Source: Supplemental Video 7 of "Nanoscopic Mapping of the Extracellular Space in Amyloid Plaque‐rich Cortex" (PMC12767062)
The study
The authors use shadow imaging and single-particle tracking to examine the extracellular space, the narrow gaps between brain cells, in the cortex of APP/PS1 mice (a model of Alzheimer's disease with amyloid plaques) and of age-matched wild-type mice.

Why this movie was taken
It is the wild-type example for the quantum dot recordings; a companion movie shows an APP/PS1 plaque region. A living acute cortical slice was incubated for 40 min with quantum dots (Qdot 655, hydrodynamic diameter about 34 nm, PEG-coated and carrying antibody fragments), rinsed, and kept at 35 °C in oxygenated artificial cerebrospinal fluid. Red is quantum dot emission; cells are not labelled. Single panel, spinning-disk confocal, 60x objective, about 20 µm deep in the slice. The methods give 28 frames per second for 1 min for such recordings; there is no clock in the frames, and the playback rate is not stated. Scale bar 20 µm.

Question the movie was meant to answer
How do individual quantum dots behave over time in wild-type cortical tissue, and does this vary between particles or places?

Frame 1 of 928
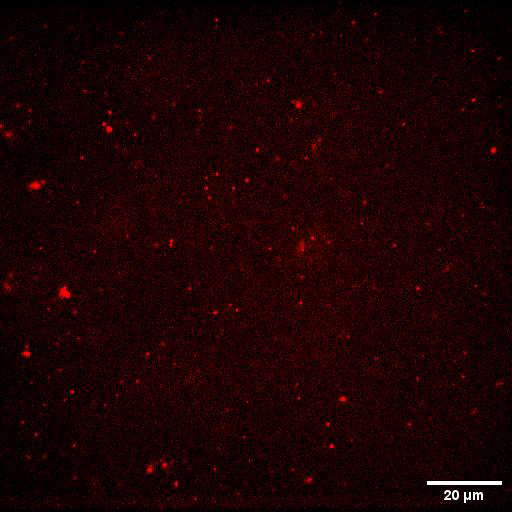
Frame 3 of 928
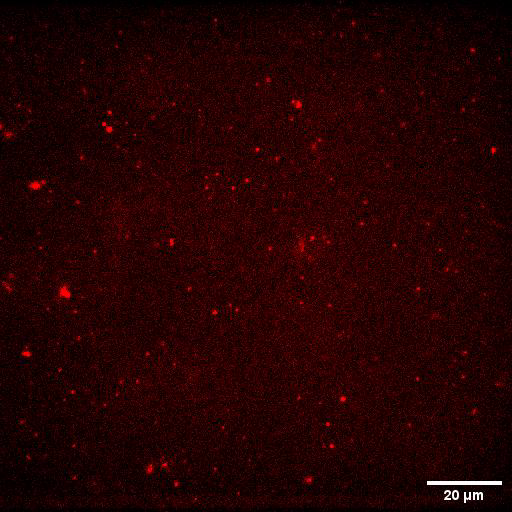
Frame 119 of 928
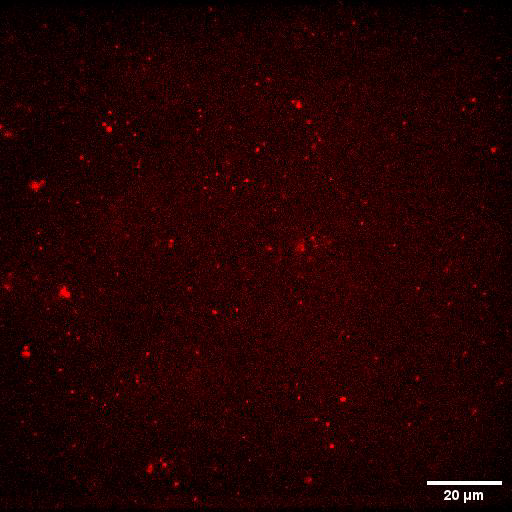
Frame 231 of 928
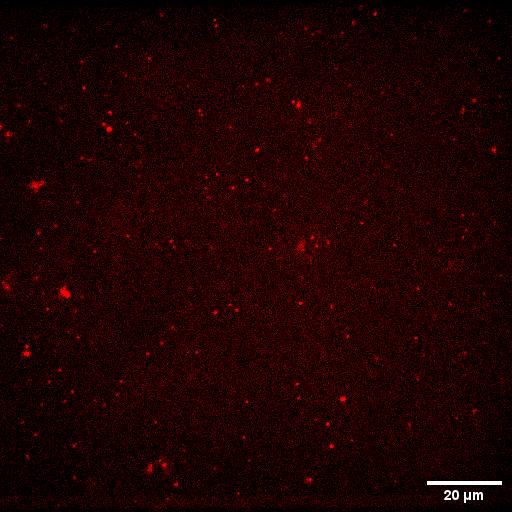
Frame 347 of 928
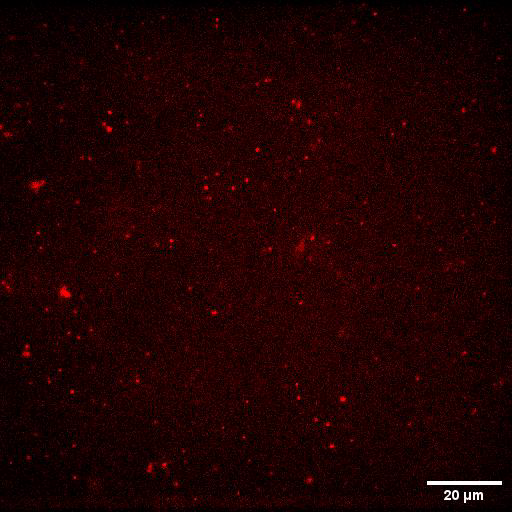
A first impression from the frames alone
A loosely held dot becomes fixed near a position it had already visited. Frames: the lower dot ranges about 0.8-2 µm from its steady partner, with a long separation in frames such as 318 and 450, then stays near 1.1 µm from about frame 463. By eye, the final site is close to places it occupied earlier (for example frame 292), so it may have revisited the site several times before staying. Its excursions look mainly directed away from and back toward the partner. Inference: this suggests a slot-like or tethered space with a sticky or narrow spot inside it, where binding is at first brief and then lasting. Progressive adhesion, capture by a membrane receptor, internalisation or a closing gap could each end the motion.

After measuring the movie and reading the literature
A roaming nanoparticle suddenly sticks in brain tissue
In a slice of mouse brain, one fluorescent nanoparticle wandered inside a pocket about 1.3 micrometres across for half the movie, then stopped within a few frames at an ordinary spot inside that pocket and stayed there to the end.

What cannot be settled comes first. Cells are unlabelled and no treatment was applied, so the cause of the halt is untested, and the one proposed test that could be run, for an earlier favourite site, came out against the reader.

Two dots sit close together left of the centre of this wild-type movie. The upper one stays still. The lower one roams for the first half and then stops. Fitting both dots in every decoded frame shows the halt clearly for this one dot: scatter drops in one step at frame 461, from about 0.4 µm to about 0.1 µm, and it remains about 1.1 µm from its partner to the end. Reference spots drift by about 0.1 pixel in the median. Brightness is similar before and after, and successive frames show the dot travelling into place. A few fixed blinking emitters do not reproduce its positions. After the halt it still scatters more than a simulated static spot, so slight motion may remain.

The proposed biology holds in part. The dot was confined to a pocket about 1.2-1.3 µm on a side. The pocket is not a slot pointing at the partner, because the dot moved almost equally in both directions. The final site was visited 18-19 times, but its 17% share of time is within what wandering would give (4-23%), and two other places held the dot longer. Brief binding ripening into lasting binding is not shown.

The simplest account is a nanoparticle that adheres or wedges once while exploring a small extracellular pocket. Three of 386 other wild-type tracks wander and then stop for a long time, two of them clearly; in the APP/PS1 movie the only long candidate of 474 is drift. These are not rates: the survey missed the reported dot itself, although it raised only one false switch in 465 simulated tracks. Uptake, anchoring and a closing gap remain open; an endocytosis blocker left quantum dot tracks unchanged in a related study.

The source paper gives confinement and a 38% immobile fraction as population values, and I found no description of one dot changing state. Its supplementary pictures could not be displayed. Stuck and free dots in acute slices are in print, as are temporary arrests of membrane proteins. This is a clear example of a known kind.

A weaker reading is that the dot circled something about 1 µm wide before stopping. That test was chosen after the fact and weakens with slower simulated motion.

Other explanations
1. Uptake by a cell (about 10%). For: lasting stop. Against: an endocytosis blocker did not change QD tracks in hippocampal slices. Untested here.
2. Local narrowing of the gap (about 10%). For: would also fix the dot. Against: partner and reference spots stay put. Cells unlabelled; untested.
3. Motion on a membrane through a bound protein, then anchoring (about 8%). For: temporary arrests are known for membrane proteins. Against: nothing direct. Untested.
4. Three fixed blinking emitters (under 1%). Against: three centres leave 33% of positions more than 0.3 µm away, six leave rms 0.135 µm per axis; frames show travel.
5. Drift, focus or codec artefact (about 1%). Against: median drift about 0.1 px, partner steady. The codec stand-in was JPEG, not the movie's own.
6. The reader's sticky spot with brief then lasting binding. Not supported: earlier occupancy is at chance. A weak site with rare strong binding is not excluded.

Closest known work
Nearest: PMC4793083 (passages opened): in acute rat brain slices, QDs were either stuck to membrane or diffusing in the extracellular space. Same two states; one dot switching is not in the passages read.
PMC12767062 (source, opened in part): same movie; confined and immobile fractions, no switching found.
PMC10242443 (passages opened): QD655 in hippocampal organotypic slices, confined tracks, larger after hyaluronidase. Same confinement; no arrest described in the passages read.
PMC5691105 (passages opened): repeated arrests of membrane proteins lasting seconds, in cultured cells. Same kind of intermittent halt, different compartment.
PMC7351768 (passages opened): nanotubes in the extracellular space; immobile ones excluded.
PMC9479209 (opened, only a reference returned). PMC4608688 (abstract only): two-state switching analysis.
Left as new: one dot caught changing state inside the pocket it had explored, with its site shown to be no earlier favourite.

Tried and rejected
Fixed blinking emitters, three to six. Drift. Motion along the partner axis only. Dwell peak at the final site: absent. Ring survey of other dots: uninformative, since simulated discs also gave zero. Ring-then-stop in the WT dot near (383, 92): similar track, frames too dim and blocky to rely on. Survey of switches as a rate: rejected, because it missed the reported dot and many hits are end-of-track jumps or short arrivals. Final site revisited beforehand in the three long WT wander-then-stop tracks: 8%, 40% and 5% of mobile points within about 0.28 µm, so frequent revisiting is not general.

